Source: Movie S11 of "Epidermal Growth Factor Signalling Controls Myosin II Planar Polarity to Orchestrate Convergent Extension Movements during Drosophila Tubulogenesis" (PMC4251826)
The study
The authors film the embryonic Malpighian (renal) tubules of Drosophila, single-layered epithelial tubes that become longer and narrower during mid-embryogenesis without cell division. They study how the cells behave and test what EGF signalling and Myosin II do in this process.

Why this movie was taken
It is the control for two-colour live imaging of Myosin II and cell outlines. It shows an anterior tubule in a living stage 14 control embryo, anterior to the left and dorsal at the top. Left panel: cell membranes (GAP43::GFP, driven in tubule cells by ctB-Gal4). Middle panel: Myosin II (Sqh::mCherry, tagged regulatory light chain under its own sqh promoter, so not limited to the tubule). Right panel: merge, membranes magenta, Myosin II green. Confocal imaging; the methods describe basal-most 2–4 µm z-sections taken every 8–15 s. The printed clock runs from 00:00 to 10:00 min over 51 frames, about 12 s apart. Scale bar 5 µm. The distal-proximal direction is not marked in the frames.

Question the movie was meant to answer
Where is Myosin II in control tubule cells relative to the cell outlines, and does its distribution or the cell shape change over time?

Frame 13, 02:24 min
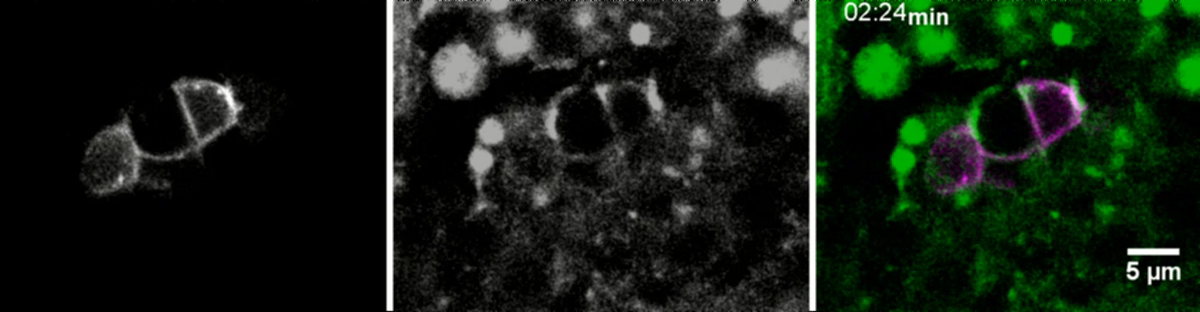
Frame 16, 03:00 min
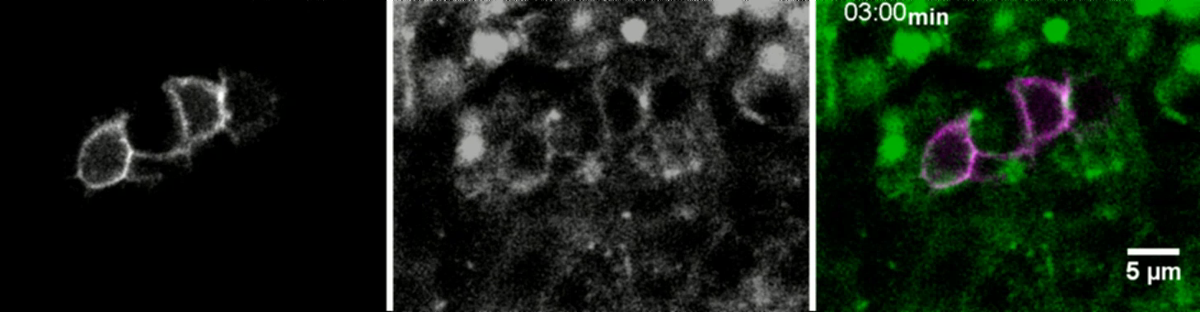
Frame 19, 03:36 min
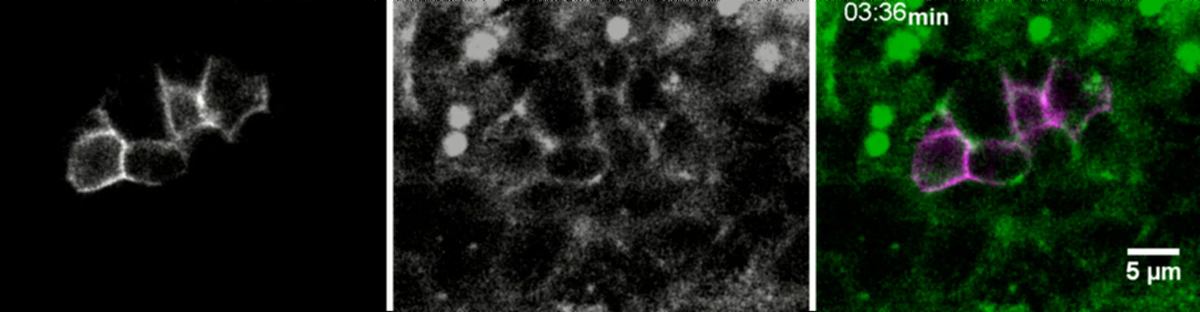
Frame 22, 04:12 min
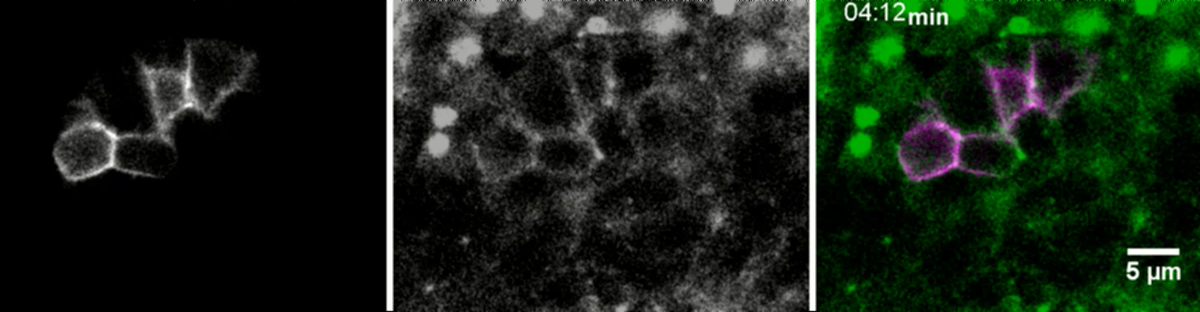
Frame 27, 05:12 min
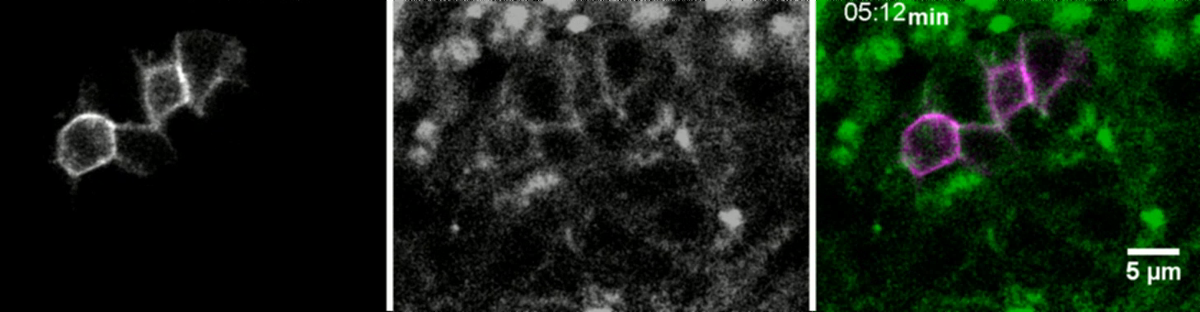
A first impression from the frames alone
Three neighbouring cells twice share an anterior Myosin II bias, about four minutes apart. Seen: at about 02:12-02:36 and again at 06:24-06:36, Myosin II lies toward the anterior or anterior-dorsal side of all three cells, with weaker rims elsewhere. Between episodes the pattern disperses. GAP43 still marks the wedge-posterior contact when Myosin leaves it (07:36), so membrane density alone does not set the pattern. Inference: a planar cue, such as the EGF-dependent polarity known in this tubule, may fix the side while a tissue-wide or mechanical trigger sets the timing. Two episodes are not a period, and a band at a shared contact could belong to either cell.

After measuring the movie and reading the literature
Neighbouring kidney-tube cells: shared pulse side, unproven timing
In a fly embryo's developing kidney tube, two neighbouring cells (and possibly a third between them) twice show the motor protein myosin on their front sides at the same time, but these overlaps are not clearly more frequent than the known lengths of each cell's own pulses would give by chance.

First the limits. The idea of a shared trigger needs more overlap than independent cells would give, and it needs each cell to own its band. The first was tested and not shown; the second could not be settled for the middle cell. Volumes, a marked tip cell and EGF dependence cannot be tested here.

What is seen: in two of two episodes, two of three cells (the unlabelled and the posterior) have Myosin II crescents on the anterior or anterior-dorsal side, 2.3 to 2.9 times the rim median. The wedge cell between them is brightest at its posterior contact in frames 13-14 and 33-36, with a smaller spot at its anterior-dorsal corner. The band's offset from the membrane label did not tell whose it is.

Timing: the unlabelled cell pulses in frames 7-17 and 31-41, the posterior cell in 1-5, 12-18 and 31-37. Their onsets are a minute apart the first time and the same the second. Their joint frames match circular-shift expectation (13 against 11.7, p 0.46) and their signals do not correlate. Adding the wedge cell gives six triple frames against 2.9 expected, p 0.14, and p 0.05-0.08 at other thresholds: a hint, from the least certain cell.

The paper's own numbers, pulses of 2 min and gaps of 1.8 min, mostly proximal, give a cycle near four minutes. Three independent cells overlap at least once in 54% and twice in 14% of simulated movies.

Movie S9 shows rows of same-side crescents, most clearly at 11:04-12:00. Regions about one cell apart are uncorrelated (r -0.005, p 0.60), where a 10% shared component would have been found every time and a 5% one in 60% of runs. Far regions gave r 0.032, p 0.02, and regions less than a cell apart 0.097; drift or a crescent spanning both could explain these, but I did not separate them. Section area also correlates with the bias in all three cells, so focus contributes.

Figure 5E prints these two moments as control proximal pulses. Figure 7 draws proximal Myosin in neighbours and calls neighbour pulses asynchronous. Figures 4, S2-S4 and the S5 text add polarity and single-cell timing, none on neighbours. A published test of neighbour co-occurrence exists for the ventral furrow.

The side is published. Common timing is unproven in this one tubule; chance overlap is the simplest account, and weak coupling remains open.

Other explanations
1. Focus or tissue movement brings the basal cortex of several cells into the plane together (about 15%, mostly as a contribution). For: bias correlates with section area, outer edges light up together in frames 30-32, weak far-tile correlation in S9. Against: bands move along the cortex and U and P differ in timing in episode 1.
2. Local or tissue-wide trigger, the reader's inference (about 10%). For: the measurements listed as against the best explanation. Against: U-P null and S9 neighbour spacing null. Strong lasting synchrony of S9 neighbours is unlikely; weak or occasional coupling is not excluded.
3. Shared-contact double counting makes the wedge look anterior: likely for W (its peak is posterior in frames 13-14 and 33-36), unproven because band ownership was not resolved. It compounds with the others.
4. Membrane density or channel leak (about 1-3%): the unlabelled cell has bright crescents and GAP43-rich contacts lack Myosin between pulses.

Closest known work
Nearest: PMC4251826 (source, opened, long passages): same movie and moments, same polarity and pulse length; left over is only whether neighbours' timing is independent, which the paper assumes in its model and does not measure. PMC4445457 (Xie and Martin 2015, opened, passages): tests neighbour pulse co-occurrence against a randomised null in the ventral furrow, enriched next to ratcheted pulses; same question, apical and another tissue. PMC4759631 (opened, one passage): basal myosin oscillations in follicle cells, with precocious asynchronous oscillations; different tissue. Abstracts only: PMC5865161, PMC5399299, PMC4656187, PMC3898071.

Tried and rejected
Bright-structure count per frame in S9 (Fano 1.88): confounded by bleaching, drift and texture. Band ownership by Myosin-GAP43 offset: W-P offsets lean toward P at frames 12-13 (+1.4, +2.2 px) and 33-34 (+0.8, +0.6) but range from -1.6 to +2.9 over the sampled frames. W anterior bias at frames 8-10: distrusted because it depends on a low rim median. Dipole score: W-P -0.51, reflecting the shared contact.

